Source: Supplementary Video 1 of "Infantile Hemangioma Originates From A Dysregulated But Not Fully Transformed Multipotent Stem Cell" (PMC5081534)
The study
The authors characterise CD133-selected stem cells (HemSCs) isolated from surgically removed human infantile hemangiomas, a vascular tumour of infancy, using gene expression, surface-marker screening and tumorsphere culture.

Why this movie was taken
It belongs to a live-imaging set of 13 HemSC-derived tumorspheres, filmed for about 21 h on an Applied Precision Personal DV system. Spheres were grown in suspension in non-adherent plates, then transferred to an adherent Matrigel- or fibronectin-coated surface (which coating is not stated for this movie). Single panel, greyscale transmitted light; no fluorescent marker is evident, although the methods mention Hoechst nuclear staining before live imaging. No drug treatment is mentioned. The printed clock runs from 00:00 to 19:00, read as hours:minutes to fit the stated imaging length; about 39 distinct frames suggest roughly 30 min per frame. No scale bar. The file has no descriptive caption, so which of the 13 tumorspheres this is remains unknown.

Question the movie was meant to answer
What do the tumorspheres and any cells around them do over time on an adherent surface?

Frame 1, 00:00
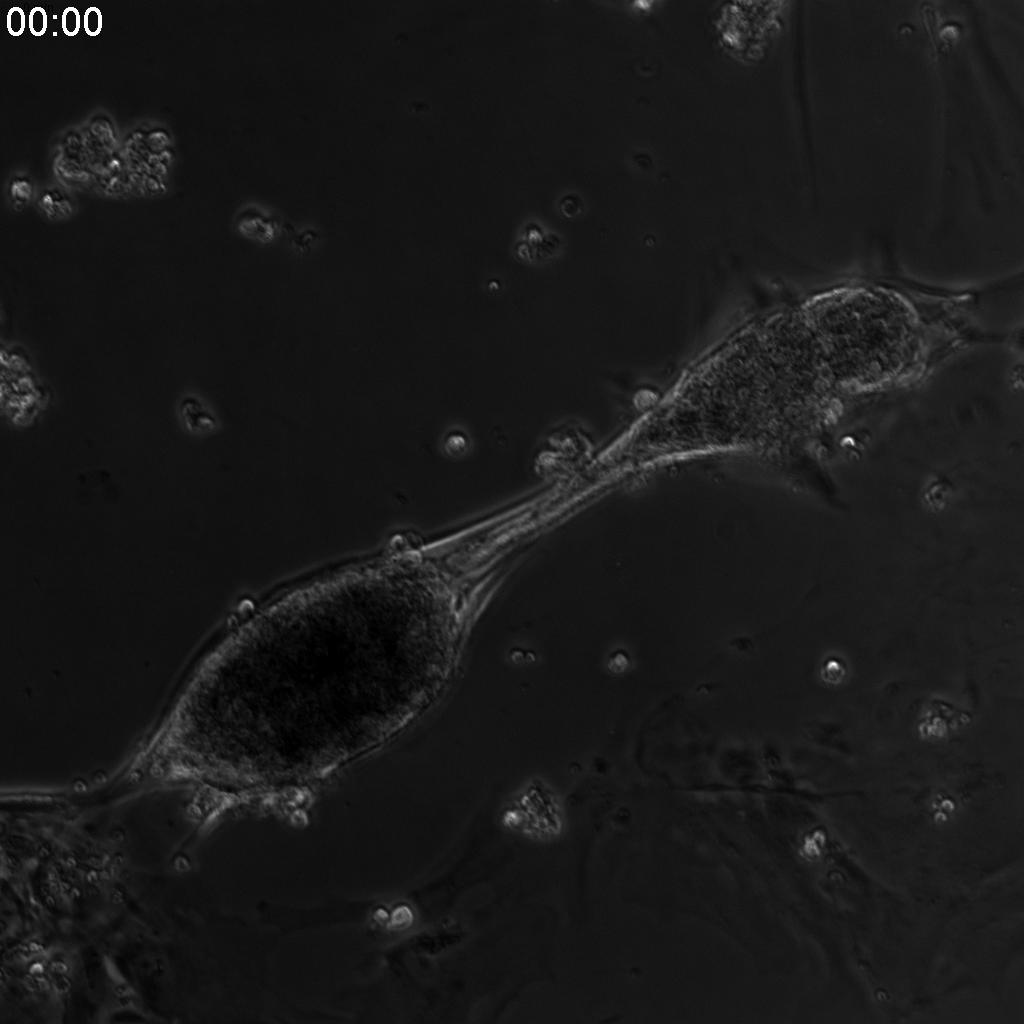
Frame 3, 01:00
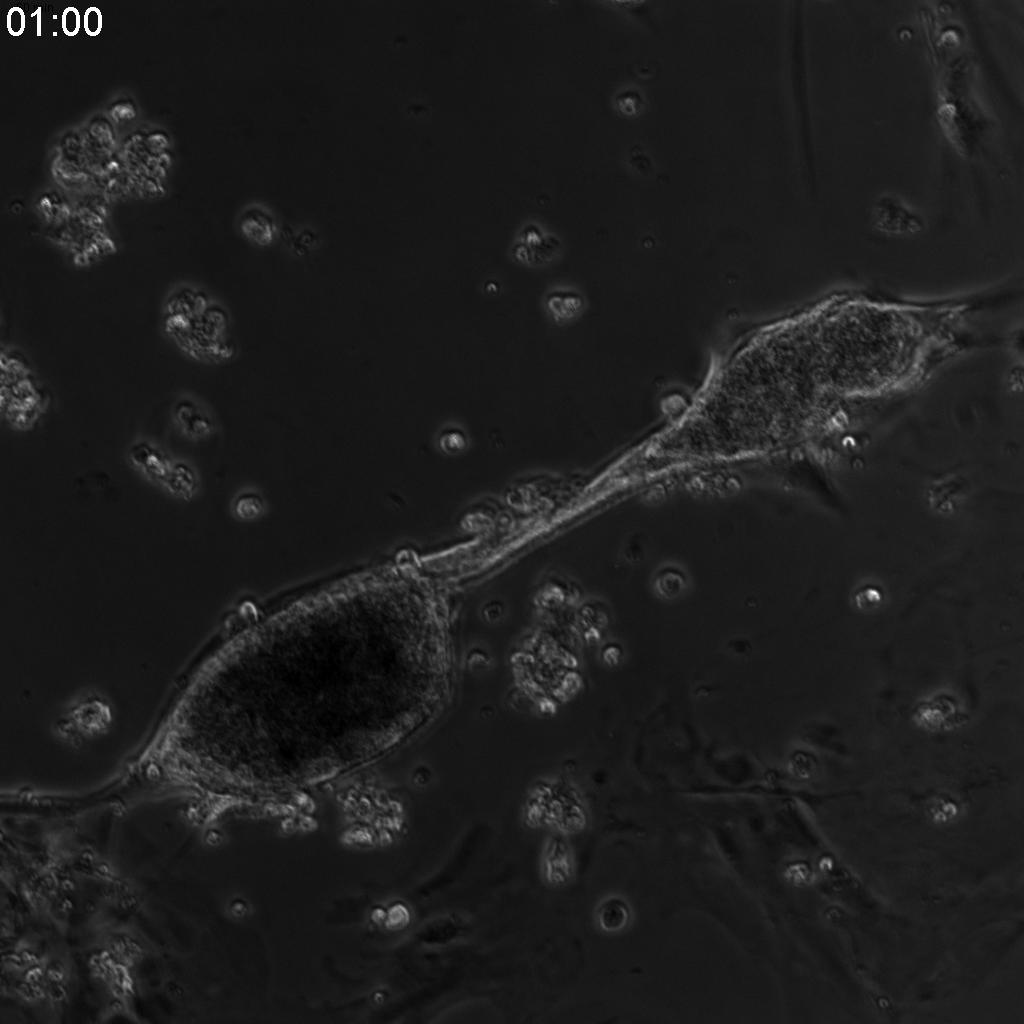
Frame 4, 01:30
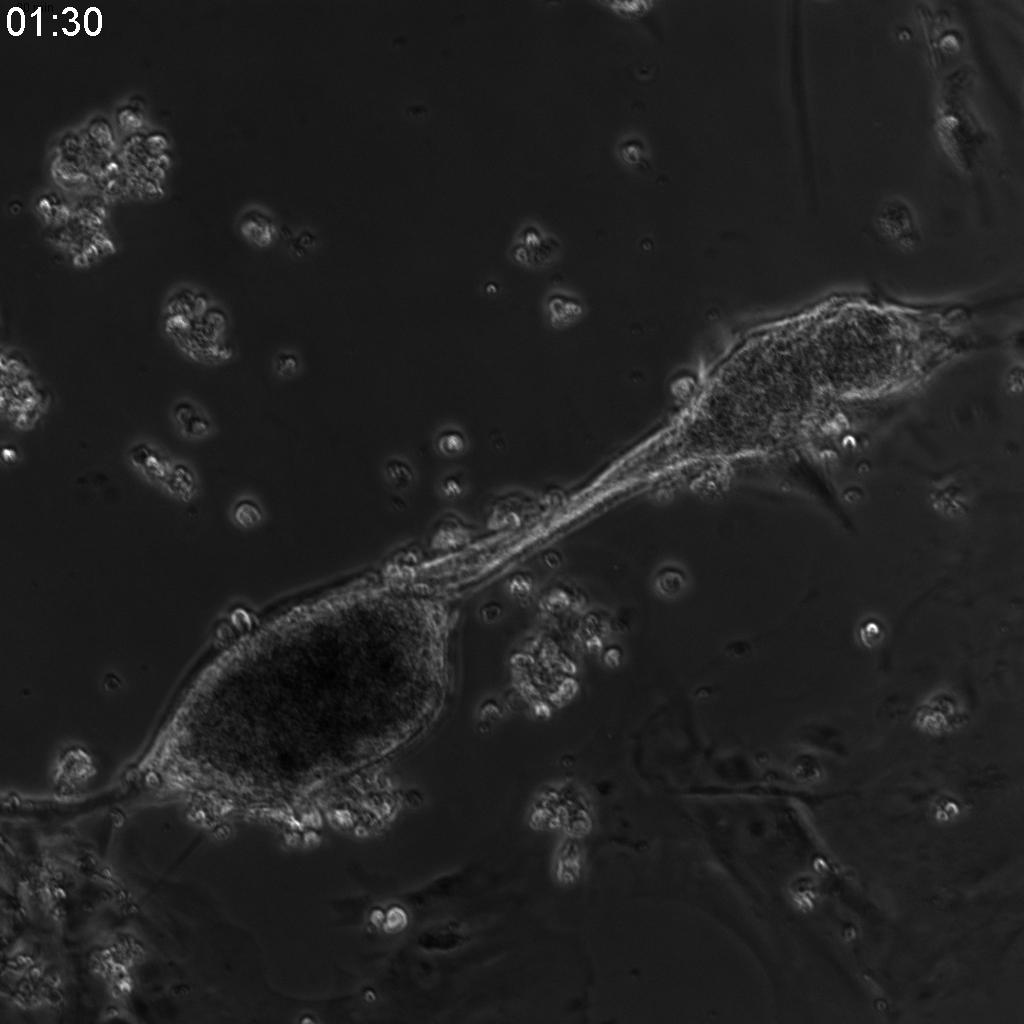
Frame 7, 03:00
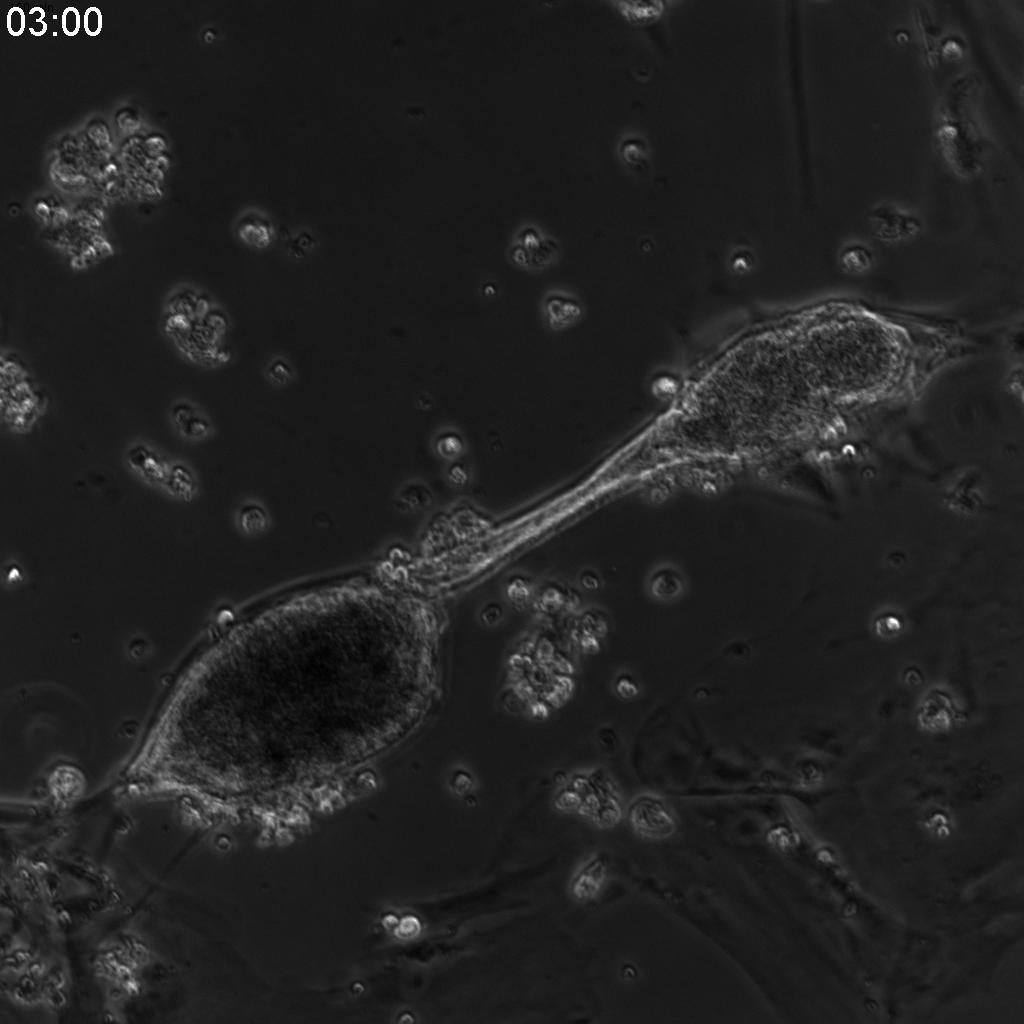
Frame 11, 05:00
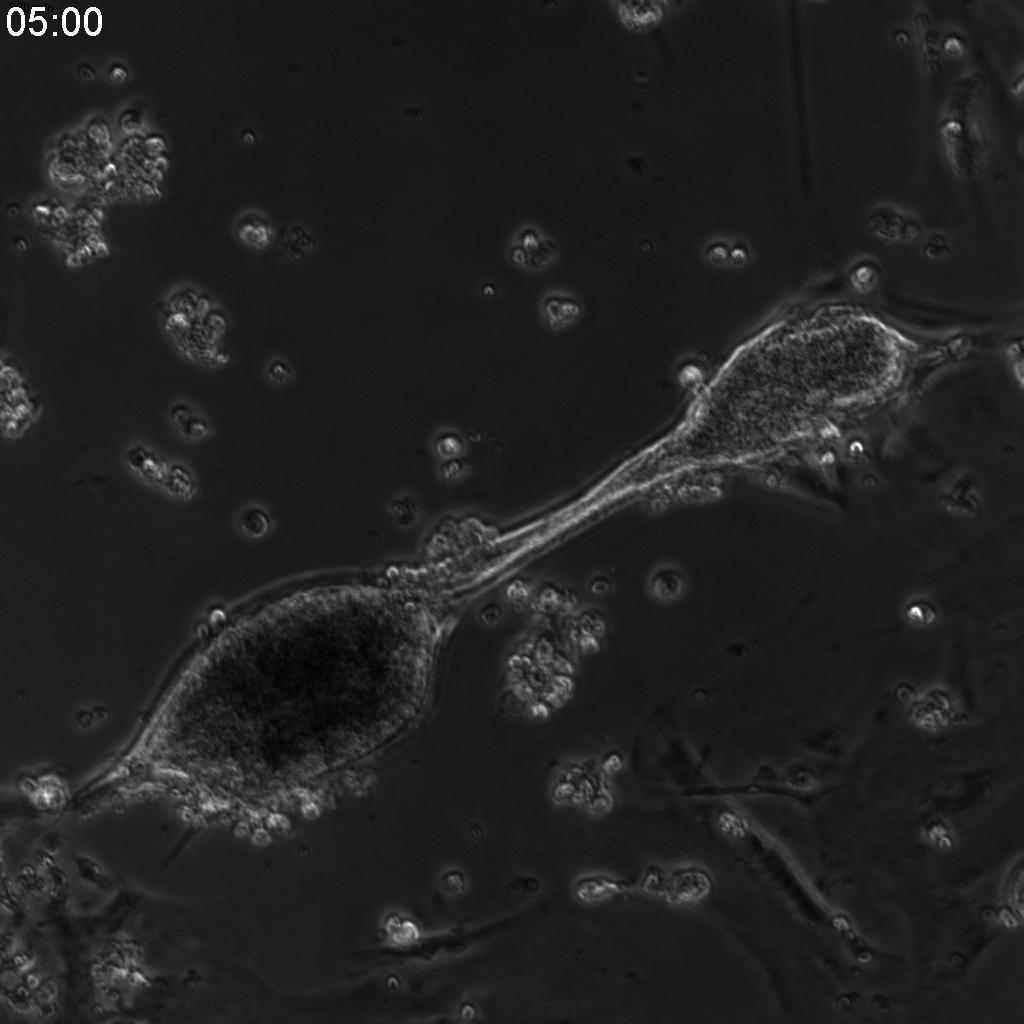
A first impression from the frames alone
Two linked tumorspheres remain a stable dumbbell instead of coalescing or pinching off. Seen: a bridge present from the start stays straight and continuous for 19 h while the gap between the spheres barely changes, although both spheres and both outer tethers keep remodelling. Known from other work: cohesive aggregates in broad contact often round up together like viscous drops, whereas a thin, purely liquid-like neck would be expected to thicken or break. Inference: coalescence is arrested, either by actomyosin tension balanced at the outer anchors or by a solid-like, matrix-rich tie. For vessel-forming tumour stem cells, such a persistent cord between cell masses could be an early network-like arrangement, but this movie gives no evidence of endothelial identity or a lumen.

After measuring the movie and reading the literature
A cell cord keeps its length for 19 hours
In one filmed pair, two clumps of hemangioma stem cells stayed joined by a cord for 19 hours without merging or separating, even though the cord once jumped sideways; why they stay apart was not tested.

What is untested comes first. Nothing here was cut, inhibited or stained, and only one joined pair exists in the three available movies (1 of 1 pair, 1 of 3 movies). The cause of the stability therefore stays open.

Two tumorspheres, one large and dark, one smaller and two-lobed, are already joined by a multi-strand cord when filming starts, with tethers leaving both outer ends. The first reader said the dumbbell neither merges nor pinches off. That holds. After correcting for drift of a few pixels, the centres stay 541-558 px apart for 18.5 h (SD 0.95%). The facing ends vary more, 332-358 px, but end where they began. Clean cord width is 22 px early and 27 px late.

The cord is not motionless, so 'stays straight' needs correcting. Between 03:30 and 04:00 it moved sideways by about 15 px, while debris moved 0-2 px and the small sphere's core 2-3 px, though some of these points matched poorly. A hazy skirt beside the small sphere vanished in the same interval. I infer that a side anchor let go. This suggests a cord largely free of the dish and pulled sideways beforehand. Against my reading, the distance between the spheres did not change at the jump, so there is no evidence from it that the cord pulls the spheres together. Later, cord texture slid about 47 px towards the large sphere, a movement that passes a backward check; an earlier slide the other way does not. A clump also travelled along the cord's surface, followed by eye. Motile cells in or on the cord are likely; a matrix core is not excluded.

The interpretation is partly supported: force balance is plausible and leads, but plain adhesion of both spheres to the dish is a serious rival, and slow fusion beyond 19 h remains possible. The vessel-network idea has no support.

The other two movies hold no comparable pair and cannot test it. The source paper uses the video for derivative cells and their 'dynamic interaction' with spheres; its Figures 6 and 7 show spheres without a cord.

The nearest paper I opened reports cables between small and large melanoma aggregates in Matrigel that contract and pull them together. Spheroid fusion by neck growth and force-stabilised endothelial networks are further relatives. A cord between aggregates is therefore known. What is left as new is one example, in another cell type, that keeps its length for the whole recording. The deciding test is to cut an outer tether and see whether the spheres approach.

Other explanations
(1) Spheres held apart by their own adhesion to the dish, cord a passive link: about 25%. For: small-sphere core barely moved at the jump; spread cells lie under it; no length change at the jump. Against: the big sphere's facing end followed the cord by 9 px, and both spheres drift or rotate by 10-40 px.
(2) Matrix-rich solid tie as sole cause: about 12%. Phase contrast cannot exclude a matrix core; sliding texture argues against a wholly inert strand.
(3) Fusion or necking too slow for 19 h: about 8%. A slow shortening from 558 to about 545 px and slight thickening do not exclude this.
(4) Imaging artefact: not supported; debris is near-static through the jump and consecutive frames differ.
(5) Early vessel network: no support; no lumen or endothelial label, and the paper's spread cells are partly PDGFR-beta positive.

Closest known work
PMC5338862 (passages opened; melanoma, citing breast tumour lines, 3D Matrigel): nearest. Same: a multicellular cable joins a small and a large aggregate. Differs: there the cable contracts and draws the small aggregate into the large one within hours. Left as new here: one cord, in hemangioma stem-cell spheres, that keeps its length over the 19 h filmed; cause untested.
PMC7387529 (passages opened): spheroid pairs fuse by neck growth in broad contact; no suspended cord.
PMC6327038 (passages opened): endothelial networks stabilise over 24 h, force carried along aligned fibres; single cells, not spheres.
PMC3972096 (passages opened): tension along collagen lets breast epithelial structures merge over time; in gel.
PMC7432950 (passages opened): 'stable bridges' are about 2 micrometre cytoplasmic channels, a different structure.
PMC8596109 (search result only): mesenchymal stromal spheroid fusion.

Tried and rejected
Dark-core area rejected: brightness rises about 40% in the movie and shifts the threshold. Whole-chain outline by local contrast joined debris and gave widths of 53-78 px; replaced by ridge width on clean frames. An early width measure failed on clump-covered frames. Debris controls: one small-window track jumped about 10 px late; of two later controls, one is stable to about 2 px after the first few frames, the other, beside the big sphere, wanders up to 27 px in W and is not a valid static control over the whole movie. 'Back-and-forth' sliding withdrawn: only the later leftward slide passes the back-track check. 'Snapped to a straighter line' withdrawn: straightness was not measured. No match for arrested coalescence of cell aggregates in the search; a limit of the search, not evidence of absence.

